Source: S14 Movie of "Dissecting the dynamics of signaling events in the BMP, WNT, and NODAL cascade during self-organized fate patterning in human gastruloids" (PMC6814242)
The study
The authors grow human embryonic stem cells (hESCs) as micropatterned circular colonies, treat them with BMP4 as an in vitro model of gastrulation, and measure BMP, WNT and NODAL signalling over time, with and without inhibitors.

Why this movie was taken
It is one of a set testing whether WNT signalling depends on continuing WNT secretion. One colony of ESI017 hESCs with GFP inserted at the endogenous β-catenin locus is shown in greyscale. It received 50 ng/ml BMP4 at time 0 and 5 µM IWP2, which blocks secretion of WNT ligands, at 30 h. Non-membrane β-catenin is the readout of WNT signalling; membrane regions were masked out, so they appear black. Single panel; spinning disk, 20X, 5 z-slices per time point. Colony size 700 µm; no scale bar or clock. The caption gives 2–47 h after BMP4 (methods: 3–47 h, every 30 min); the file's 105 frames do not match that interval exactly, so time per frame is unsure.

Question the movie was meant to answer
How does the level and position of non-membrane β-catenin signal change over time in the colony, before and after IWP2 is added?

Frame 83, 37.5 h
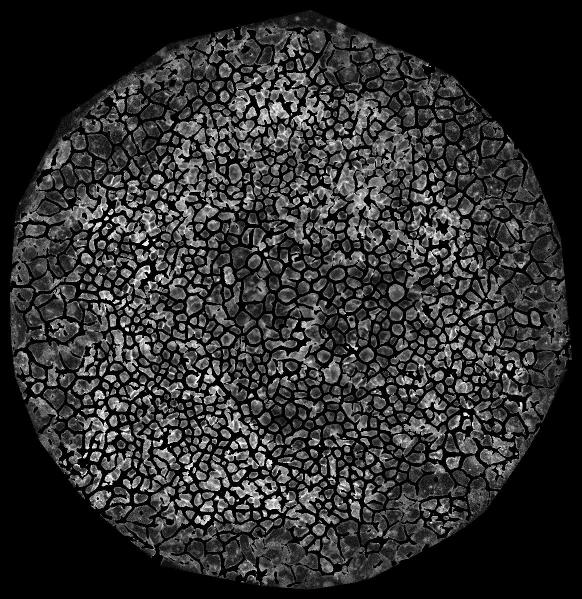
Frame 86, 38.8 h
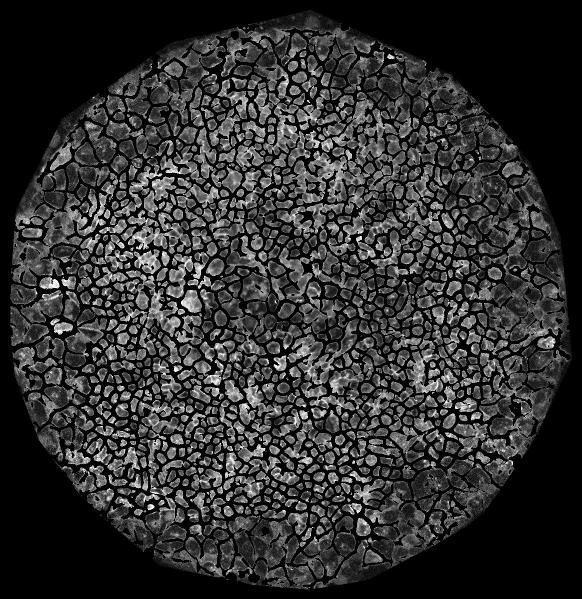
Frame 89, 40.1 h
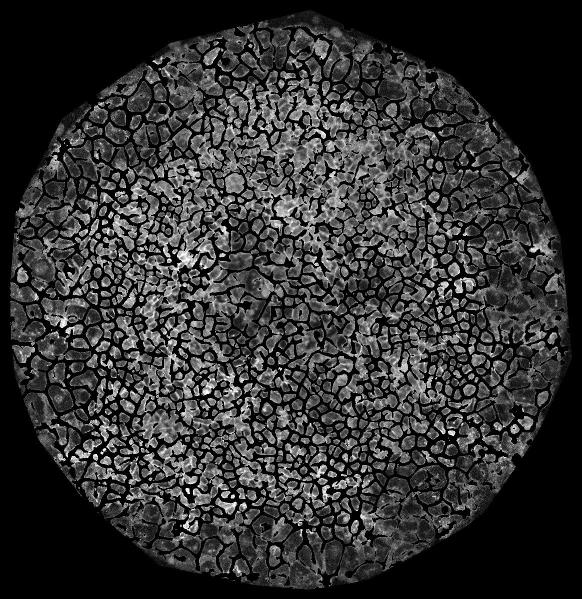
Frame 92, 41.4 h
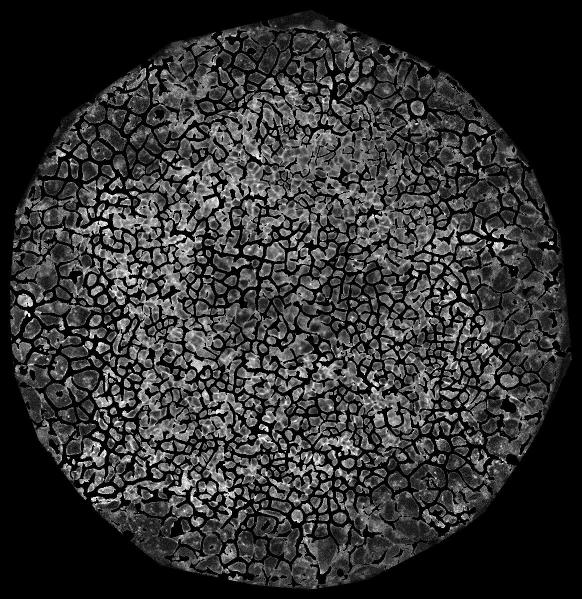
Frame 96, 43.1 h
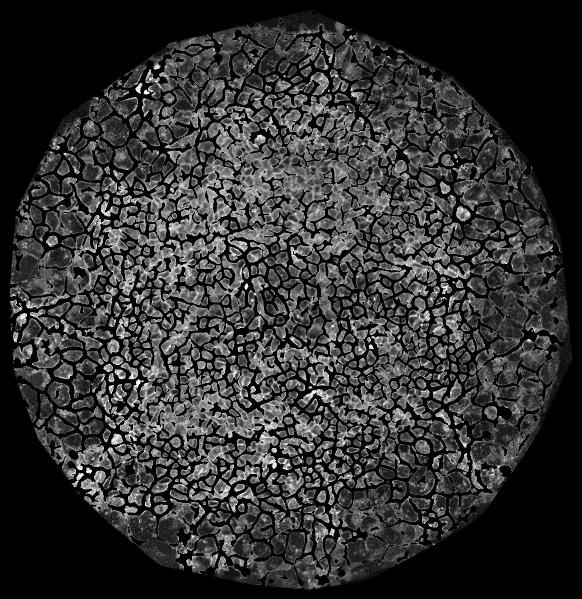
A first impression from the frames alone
Closed junction outlines break up behind the front. Frames: the sharp closed outlines of 27–37 h give way to short masked fragments and a fine unmasked mesh, patchily in the upper arc by about 40 h and across much of the central close-up at 43–47 h. Knowledge: β-catenin is bound to cadherin at junctions, and streak-like cells lower E-cadherin. Inference: cells may be weakening or reshaping junctions as in an early EMT-like change, or stacking into layers. Junctional β-catenin that is released or escapes the mask would also raise the 'non-membrane' readout without WNT, which could explain part of the apparent insensitivity to IWP2, especially in the late central rise.

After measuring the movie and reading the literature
Late outline break-up: probably tracing failure, not separation
Dark cell outlines break up late in all three colonies of this experiment, with or without the WNT-secretion blocker, but bright border lines remain visible where the outlines vanish, so software failing to trace borders is more likely than cells letting go of each other, although the raw images needed to prove it are not available.

What cannot be tested comes first: there are no raw images, z-stacks, cadherin stains or nuclear marker for these colonies, so whether junctions changed is not settled here.

The black lines mark where software judged beta-catenin to lie at cell borders. They close around cells by the mid-30s of hours and then break up, as the reader saw. The area inside closed outlines falls from about 0.4 to 0.04 between 37 and 46 h in ring and centre. It happens in 3 of 3 colonies of this experiment: no IWP2, IWP2 at 15 h and at 30 h, at three thresholds. The upper-right sector leads in S14.

The more likely reading is that borders stay and the mask misses them. In 3 of 3 rings, unmasked bright lines cover more area at roughly kept brightness (S14 3.9 to 11.1%, 142 to 137). Closure is also temporary: before 18 h the outlines are equally broken, and at about 20 h mask area jumps in one frame in 3 of 3 colonies, although closed fraction jumps in only one. The mask was drawn on a maximum projection.

Several measurements count against a tidy account. Line contrast and crowding changed in the S14 ring mainly before the break-up, not during it, so they are not shown to cause it. More unmasked line is partly expected once a mask shrinks, and S13 line brightness fell 7%. And while S14 shows no front order (17 of 25 regions open at 38-40 h; r = 0.14), S13 and S15 open later towards the centre. A real junction change spreading inward therefore stays possible, at about 15%.

Could unmasked borders fake the late central rise? They raise the absolute level. As sole cause they are unlikely in 2 of 3: in S14 off-line core pixels rise 60% and closed cells 37%, against 50% for all pixels; in S15 the rise comes while outlines become more closed. In S13 closed cells end flat while all pixels rise 17%, which leaves room for some leakage there. The paper reports that IWP2 lowers peak level and leaves spread intact.

The source acknowledges the membrane pool and shows its mask but does not mention the break-up in passages read. EMT in micropatterns is known in mouse. What is new is a caution about analysis, in three colonies.

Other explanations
1. Early EMT or junction weakening behind the front: ~15%. For: outer-to-inner opening in 2 of 3 movies (S13, S15); EMT with CDH1 loss known in mouse micropatterns (PMC5807051). Against: bright lines remain in 3 of 3 rings; no order in S14; the centre also opens, though BRA is low there in related colonies (S7 Fig). Untested: cadherin stain.
2. Stacking, overlap or taller cells as the tissue cause of mask failure (a contributor compatible with the best explanation): ~40%. For: more dark cores, fine mesh by eye. Against: in the S14 ring density rose mainly before break-up. Untested: z-stacks.
3. Focus drift, bleaching or scaling alone: ~10%. For: one-frame jumps at ~20 h in 3 of 3, brightness spikes at frames 43 and 72. Against: flat sharpness, no comparable jump at 37-43 h.
4. Released or unmasked junctional beta-catenin as the main cause of the late central rise: ~15%. For: S13 closed cells flat from 31 to 46 h. Against: S14 closed cells and core, and S15 rise with closed outlines. Untested: nuclear signal; border light from other slices could lift core pixels.
5. IWP2 brings break-up forward: S14 ~39 h against S15 ~43 h, but S13 (28.8-45.3 h) is scattered; one colony each, not established.

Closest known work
Nearest opened: PMC6814242 (source): same movies, mask and projection, recognises the membrane confound; does not describe the break-up in passages read. Left as new: only the measured time course of mask break-up in three colonies and a partial leakage check, a caution about analysis. PMC5807051 (opened; mouse micropatterns): EMT with CDH1 loss, CDH2 gain, SNAIL, CDH2+ cells beneath the epithelium at 48 h, central cells keeping CDH1; different species, fixed staining, no mask issue. PMC12790719 (opened): mTORC2 loss reduces E-cadherin and membrane beta-catenin in hESCs; genetic, not late outlines. Martyn et al. 2019: known only as reference 61 described in the source; two searches did not find it, not opened. PMC7728446, PMC13120680, PMC6234031: search lists only, not opened.

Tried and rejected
Front link by sector: none in S14, weak in S15 and S13 (r=0.14, 0.27, 0.39), so only dropped for S14. Threshold dependence: break-up survives. Defocus: sharpness flat. Local closure loss against signal gain: r=-0.02, 0.28, -0.25. Falling line contrast or crowding as the driver: poor timing in the S14 ring, so left unproven. Leakage: 2 of 3 against, S13 mixed. S9, S12 and S7 as junction controls: unusable, masks never closed. meshCV did not rise.

